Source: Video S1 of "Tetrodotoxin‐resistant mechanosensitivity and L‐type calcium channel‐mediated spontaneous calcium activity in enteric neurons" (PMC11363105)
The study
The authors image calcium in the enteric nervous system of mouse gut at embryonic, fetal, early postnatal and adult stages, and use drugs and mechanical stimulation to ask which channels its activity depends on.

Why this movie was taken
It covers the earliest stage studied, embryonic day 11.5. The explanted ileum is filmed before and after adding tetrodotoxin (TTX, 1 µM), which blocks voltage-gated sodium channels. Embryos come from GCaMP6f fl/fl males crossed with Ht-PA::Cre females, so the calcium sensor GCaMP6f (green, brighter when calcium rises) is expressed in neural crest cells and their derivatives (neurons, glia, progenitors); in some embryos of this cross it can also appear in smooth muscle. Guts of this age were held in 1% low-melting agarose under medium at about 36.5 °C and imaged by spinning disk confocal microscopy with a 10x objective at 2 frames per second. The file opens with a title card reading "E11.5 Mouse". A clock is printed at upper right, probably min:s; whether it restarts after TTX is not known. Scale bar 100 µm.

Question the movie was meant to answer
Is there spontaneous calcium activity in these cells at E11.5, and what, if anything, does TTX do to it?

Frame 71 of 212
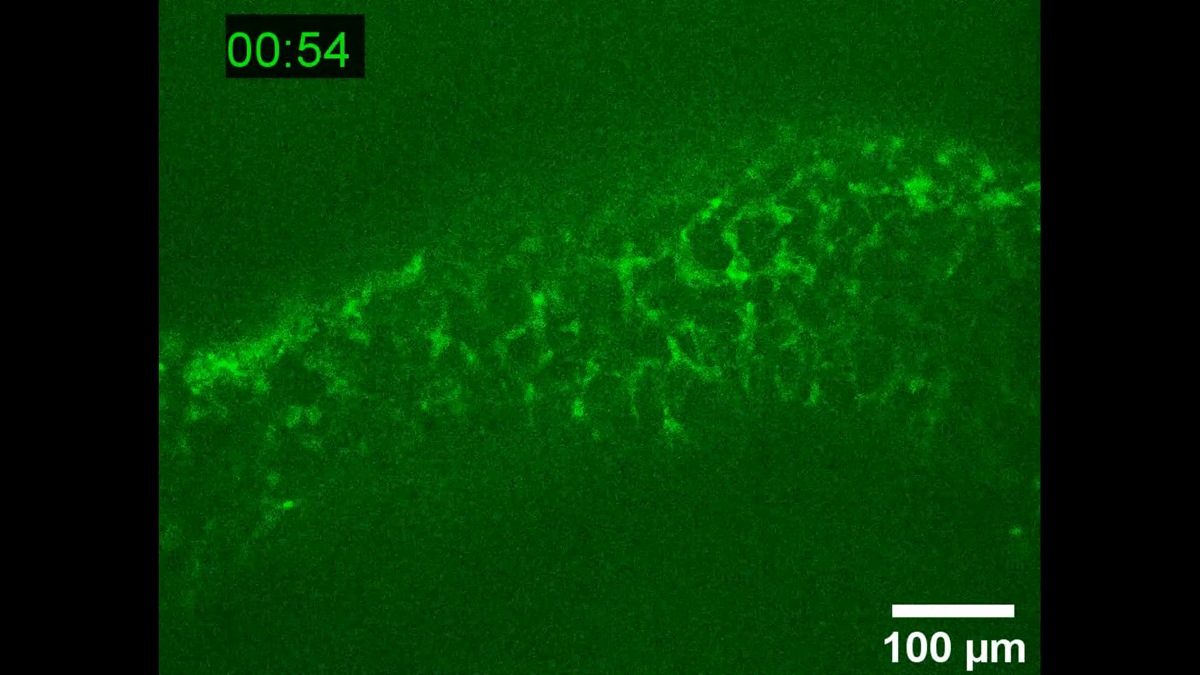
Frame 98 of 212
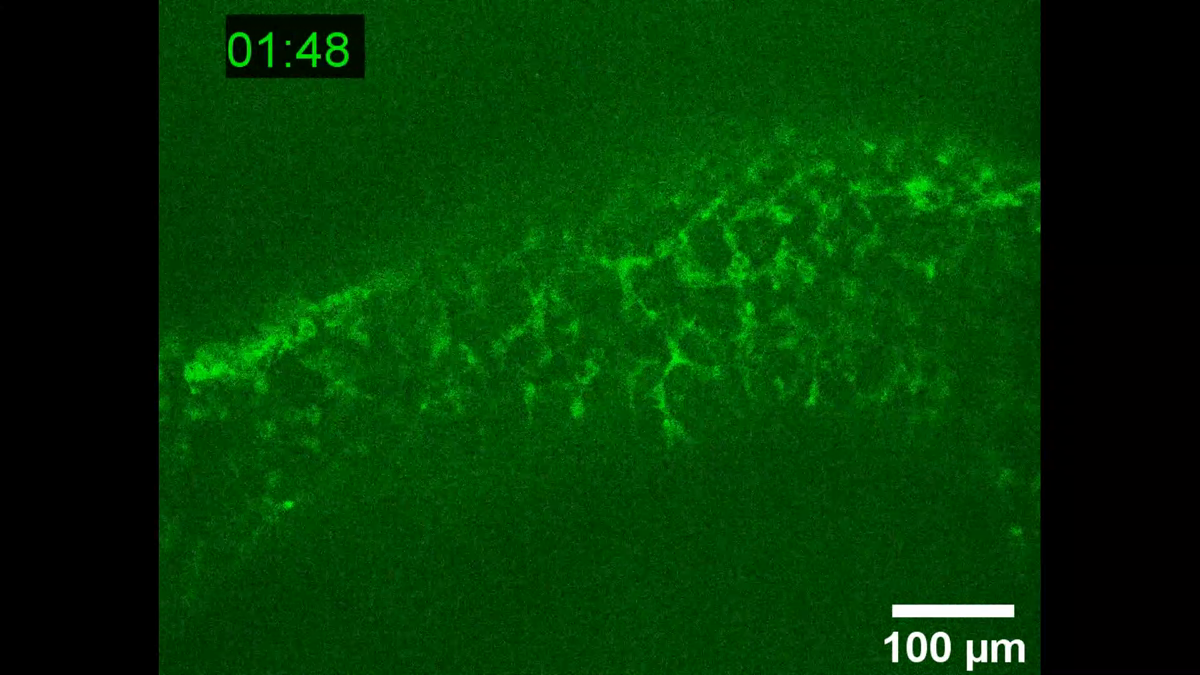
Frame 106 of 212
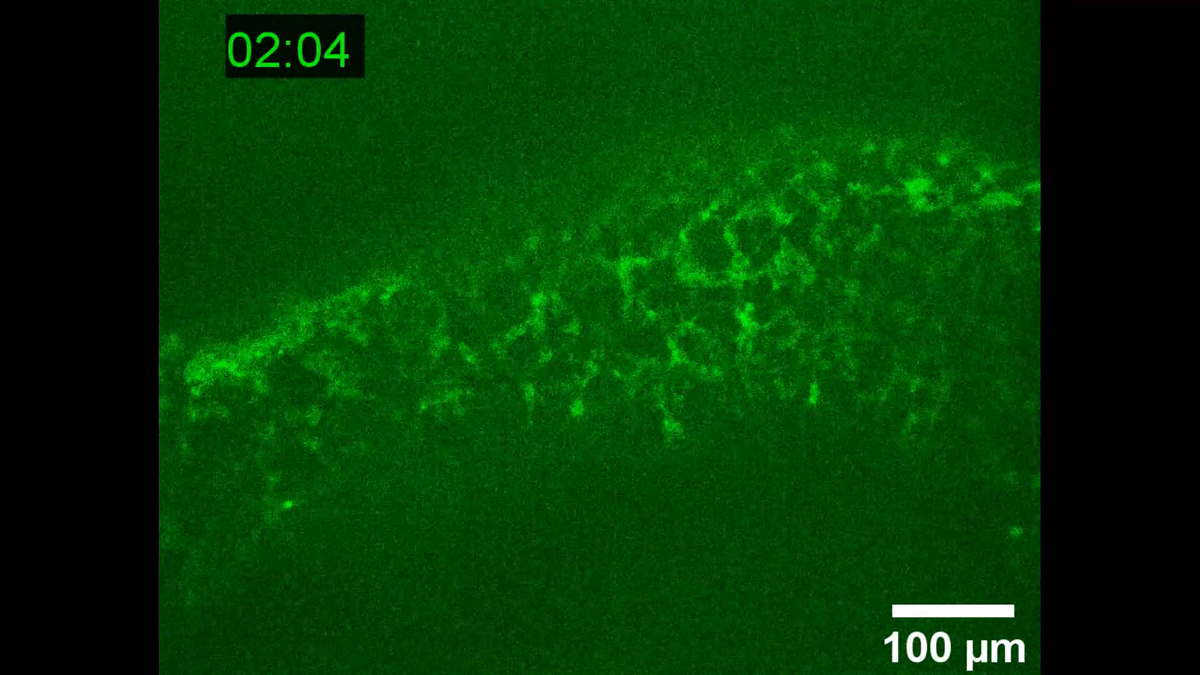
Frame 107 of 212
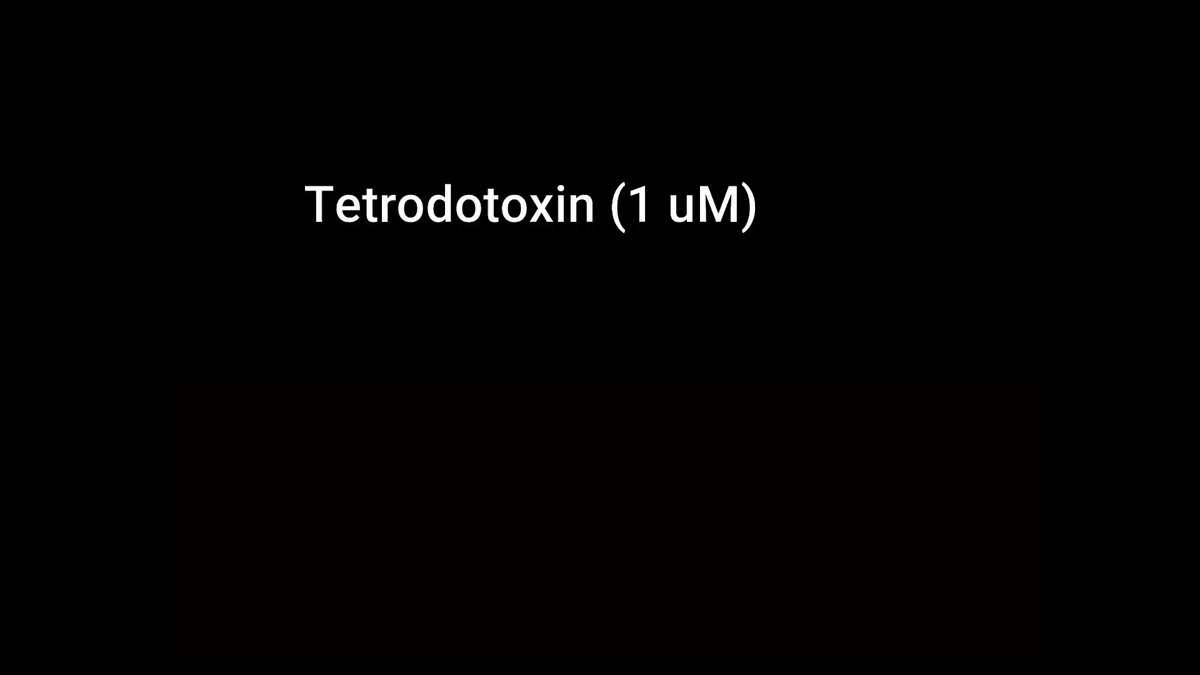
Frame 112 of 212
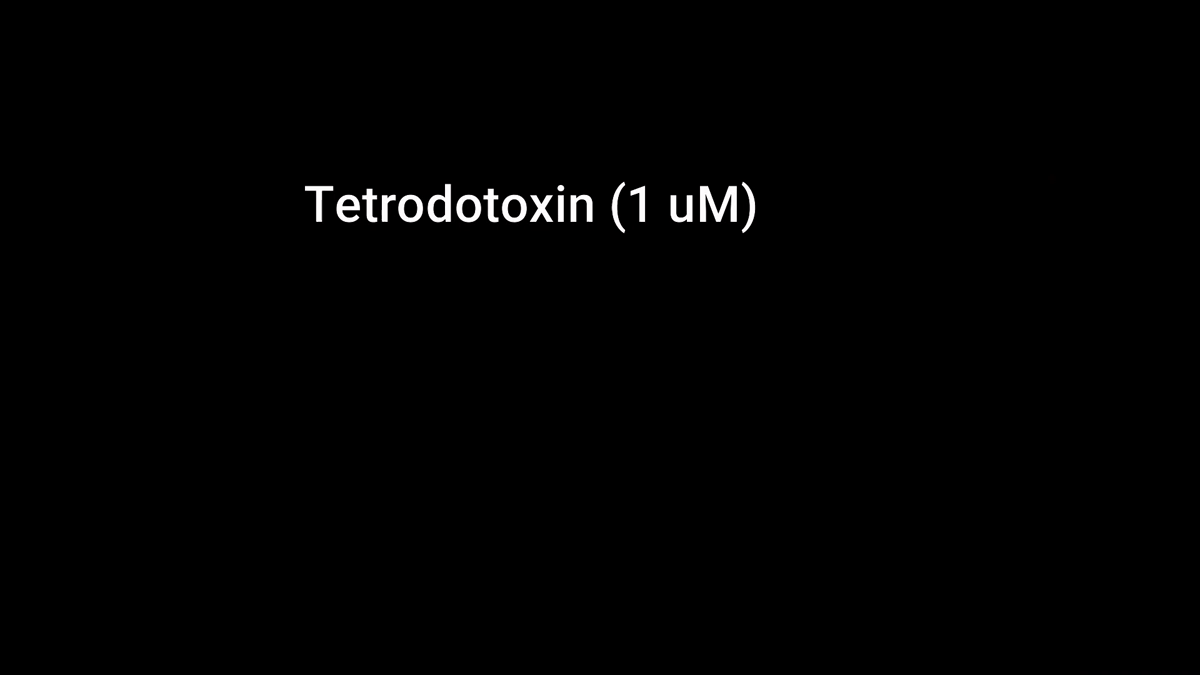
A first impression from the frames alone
The same cluster fires alone several times and once launches a multicellular wave. Seen: what appears to be the same lower-margin cluster brightens at 00:10 and 01:22 before TTX and at about 00:26-00:30 in TTX without an obvious response in the second cluster. At 01:16-01:20 in TTX it lights again, and this time a bridging cell, the second cluster and smaller neighbours follow. Inference: a strong calcium rise at the initiator is not enough to spread. Coupling would then be gated by something else, such as event size, the neighbours' refractory state, a brief contact, or a messenger threshold. The background describes activity per cell and not conditional transmission. One successful case does not show that TTX favours spread.

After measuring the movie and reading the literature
Solo-flashing gut crest cells sometimes join multicellular bursts
In one embryonic mouse gut, a crest cell flashes alone three times and is later caught up in one multicellular calcium wave, but whether that cell or a dim structure about 5 µm beside it launched the wave cannot be settled from this film.

What cannot be run comes first. Only one wave crosses this spot, the film shows one frame per 2 s, the flashing soma is clipped at the peak, and there is no other E11.5 film. Which cell launches the wave is therefore not established.

The first reader's identity claim holds. The two halves of the film show the same gut, rotated 22° and enlarged 1.28-fold, and the flashers coincide after alignment. The cell fires alone three times at 38-43% above rest, and in 3 of 3 the bridge and second cluster stay within about 3%. So a solo rise of that size did not recruit them.

The fourth event is not a matched comparison. The spot, its dark surroundings and the bridge reach about 100% within one 2 s step, the second cluster follows about 2 s later, and outer cells over 4-10 s. It covers 451 µm2 around the spot in its first frame against 104-128 µm2 for solo events.

Its origin is ambiguous. One frame before the burst the strongest signal is in a dim strip east of the soma (+41, against +21 in the upper and +3 in the lower soma). In 3 of 3 solo peaks the strip was at most +9 while the upper soma was +48 to +65, and this east-minus-soma contrast is the highest of 114 frames. Against this, the upper soma crept up for about 10 s beforehand, from +7 to +21, before the strip jumped. A dim neighbour starting the fast phase is my leading reading, at even odds; the soma triggering it, or a lamella of the same cell, remains open.

A second site helps the general claim. Before TTX two neighbours rise together; later one fires alone at 46%, close to its 55% in the joint event, and in TTX the other fires alone at 51%. Co-firing is thus not obligatory at either of 2 sites, but at the second no initiator is resolved.

The source paper plots only E11.5 event frequency, unchanged by TTX; Figure 4 has no E11.5 data. The nearest paper I opened, PMC12876838, reports that E11.5 activity is TTX-insensitive and mostly single-cell, with radial waves 100-1000 times rarer. Frequent solo flashes with an occasional wave are what it predicts. Purinergic waves are credited there to Hao et al. 2017, which I could not open.

What is left is a per-site detail from one gut. Mechanism (ATP, contact, refractoriness) is untested. Unclipped 2 Hz recordings of several waves with cell-type labels would decide it.

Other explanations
1) The soma's own rise triggers the wave, directly or via the dim neighbour. For: 10 s foot in the upper soma before the burst. Against: foot is about a third of the solo peaks, which recruited nobody in 3 of 3; lower soma silent at f188. 0.3.
2) Equal initiator events, spread gated by refractoriness or contact (first reader). At this spot the comparison fails or cannot be made: fourth event is at least twice as large and far faster, and clipped. For, at the second site: one cell reaches 46% alone against 55% with its neighbour, nearly equal; but both rise in the same frame, so no initiator is known. 0.1, and it could hold alongside the best explanation.
3) Damage or light-induced ATP release. For: abrupt, large, radial; afterwards the second cluster and upper cell undershoot by about 10-16%, and focus change is not excluded. Against: cells remain visible; soma returns to near rest. 0.1.
4) Drift or coding artefact. Drift is about 1 px; the f188 displacement survives registration; west flank (+2) and bridge (+5) are silent at f188, so it is not a ghost of f189. Below 0.02.

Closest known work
PMC12876838 (opened, passages; Nat Commun 2026) is nearest: same reporter at E11.5, TTX-insensitive, mostly asynchronous single-cell events, transients that 'could sometimes propagate radially to neighboring cells', waves about 100-1000 times rarer; ATP and an ATP-breakdown inhibitor raise waves. Same: common solo events, rare radial waves. Left as new: only the per-site detail that a cell fires both alone and in a burst, and the displaced onset in 1 wave.
Hao et al. 2017, Dev Biol (not opened; not found by search): purinergic multicellular waves in these cells, as cited by the two papers above. It may contain the per-site detail.
PMC3531288 (abstract only): wave propagation in endothelial cell networks, a general parallel.

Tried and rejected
Unmixing soma from wave after f189: rejected, soma clipped. Second multicellular event as a test of where bursts start: two cells rise in the same frame, so no source resolves. Conduction along the upper-left process: rises at +3 to +6 s but too weak for direction. My first version's claim that the wave clearly starts beside the flasher: weakened, because the upper soma rises slowly beforehand. TTX favouring waves: not claimed.

